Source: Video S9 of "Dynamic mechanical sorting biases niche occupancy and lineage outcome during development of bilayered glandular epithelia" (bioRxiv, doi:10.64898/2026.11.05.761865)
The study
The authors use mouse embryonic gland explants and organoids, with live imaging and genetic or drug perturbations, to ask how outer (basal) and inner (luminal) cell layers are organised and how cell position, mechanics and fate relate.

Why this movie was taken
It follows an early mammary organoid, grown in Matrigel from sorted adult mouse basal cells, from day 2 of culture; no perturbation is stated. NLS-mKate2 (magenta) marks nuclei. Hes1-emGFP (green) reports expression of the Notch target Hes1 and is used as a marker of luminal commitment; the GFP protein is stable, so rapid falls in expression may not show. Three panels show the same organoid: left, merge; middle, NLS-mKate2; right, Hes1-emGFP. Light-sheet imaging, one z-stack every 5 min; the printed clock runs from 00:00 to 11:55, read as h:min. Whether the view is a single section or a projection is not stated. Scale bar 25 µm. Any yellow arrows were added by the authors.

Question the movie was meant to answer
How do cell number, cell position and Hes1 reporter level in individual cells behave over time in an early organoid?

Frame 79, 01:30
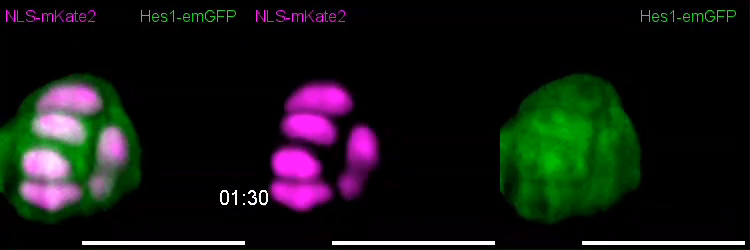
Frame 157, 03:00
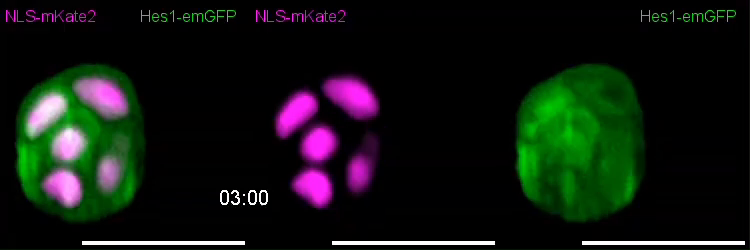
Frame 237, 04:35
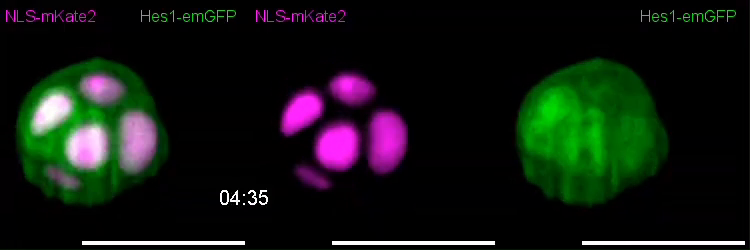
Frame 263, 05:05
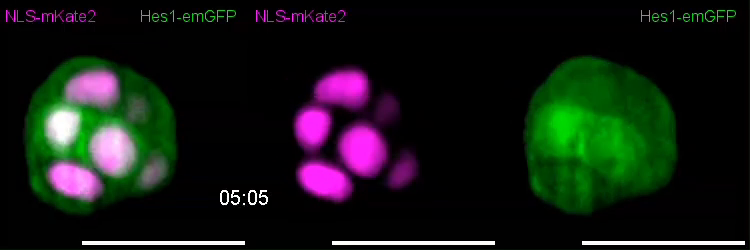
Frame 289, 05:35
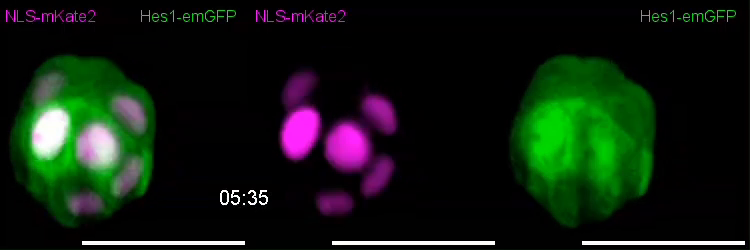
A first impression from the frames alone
Hes1 difference appears, and in the flank cell grows, before an inner position is evident. Seen: by 00:35 one near-surface nucleus carries nearly twice the reporter of the others. That cell is central by 03:00 with little further change. The neighbouring flank cell stays nearest the edge until about 06:05, yet its reporter climbs by about a third between 02:00 and 05:35. Known: GFP is stable, so the true onset of expression is earlier than the visible difference. Inference: a Notch/Hes1 bias may precede, or be independent of, enclosure. This runs against a simple rule in which becoming inner switches Hes1 on. Inherited GFP or unseen cover in depth are the main alternatives.

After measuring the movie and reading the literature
Notch-reporter difference precedes the division wave
In one small mammary organoid, two tracked cells are brighter for a Notch-response reporter about three hours before the division wave at which the paper places the split, but a single visible slice cannot show whether the brightness came before the cells moved inside.

The test that the claim needs, free matrix-facing surface of each cell in 3D against its Hes1 over time, cannot be run on this movie: it shows what looks like one section of a turning organoid without a membrane or matrix marker. So whether Hes1 precedes enclosure cannot be told.

What is seen concerns two tracked cells in one organoid. Cell A has 1.7-2.1 times the displayed reporter of the other nuclei at 7 of 7 time points from 00:25 to 00:55 and then stays flat for nearly six hours. Cell B rises by 30% between about 02:00 and 05:35 while A is flat and the others drift down; B/A goes from 1.07 to 1.37 within the same sections. Gain and bleaching do not explain this, and clipping after about 05:00 understates it. The folds are display units; the paper's normalised values differ by a few percent.

The positional half is weaker. A is already bright on entering view at 00:15-00:20 and is the innermost of four nuclei by 00:35. B is first seen deep in the section, is not clearly brighter than a third nucleus until about 01:25, and only then reaches the flank. It is outermost at just 11 of 50 time points. While it is most peripheral, 02:40-04:50, its rise is weak (6.4 units/h, interval 0.0-12.0), and its detrended signal is higher when it is deeper (rho 0.33). These count against the first reader's order. What survives is narrower: in these two cells, in-plane depth does not rank reporter level, since the shallower cell becomes the brighter.

Timing is the firmer point. The movie is very probably the paper's Organoid A, with eight cells until about 5 h. The paper places Hes1 heterogeneity during the 8-16 wave and marks this organoid at T0+5h in Fig 4A. The movie's own arrows mark it at 01:55-02:25, and A differs by 00:35. Yet the paper acknowledges a continuum of levels beforehand, its measure is a whole-organoid spread that two cells may hardly move, and Organoid B has its onset inside the wave. This is a tension in one organoid, not a refutation.

That Notch state can drive position is known: the same group showed that forced Notch activation sends basal cells inward. Left as new is an unforced difference before the wave, in one organoid, of untested cause. The authors' 3D tracks could show whether early Hes1 predicts later depth.

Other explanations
1) Position first, unseen (0.4). B is deepest in plane when first seen, A is innermost by 00:35, B's detrended GFP follows depth, and stable GFP would lag an earlier inner episode. Matches the paper's population result (Fig 4F). Against: B still gains about 30% after reaching the flank, and A gains nothing when central. 
2) Inherited GFP (about 0.4 for A, 0.15 for B; may coexist with the others). A's flat level fits; B's continued rise does not. Movie starts too late to test. 
3) Optical artefact: stripes, focus, gain, bleed-through (0.12). A and B are compared in the same section; equally red nuclei differ in GFP (00:35: red 252 and 245, GFP 164 and 78). Against me: a small GFP-red correlation exists among other nuclei (rho 0.22, p 0.002, n=200), and focus explains part of B's rise before 01:30. 
4) Track swap (0.05). The two are seen side by side at nearly all time points; A's mitosis at 07:15 fits continuity.

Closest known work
Nearest opened: PMC12084385 (passages), same group. Forced N1ICD in basal cells of organoids is followed by inward movement; the authors say intrinsic signals dictate fate, leading to positional changes, and leave Notch control of position open. Left as new: only an unforced Hes1 difference seen before the 8-16 wave in 1 organoid. 
PMC11183262 (passages): embryonic mammary bud markers uniform at E13.5, sorted inner/outer at E15.5; fixed tissue, no order in time. 
PMC12327801 (passages): live YAP/CDX2/SOX2 in 8-32-cell mouse embryos; early induction then internalisation; different system. 
PMC6486152 (abstract opening only): Notch active from the 4-cell embryo. 
Journot et al. 2025 Dev Cell (the paper's ref 17): not found in the open search and not opened; most likely place for overlap.

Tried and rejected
First segmentation merged B with a neighbour at 01:25-02:05; redone before B was quantified. Gain drift rejected: A flat, others slightly down. Simple depth effect across other nuclei rejected: rho 0.07, p 0.32, n=200; a small focus effect (rho 0.22) remains. Rim brightness as a contact test: only suggestive, stripes disturb it. 'B rises while outermost' dropped: 11 of 50 points, and slope interval reaches 0.0 in 02:40-04:50. 'B already raised at first sight' dropped: not separate from a third nucleus until about 01:25. Mature organoids as a repeat: wrong stage. Could not be run: 3D free surface, lineage before 00:00, short-lived reporter, other early movies.

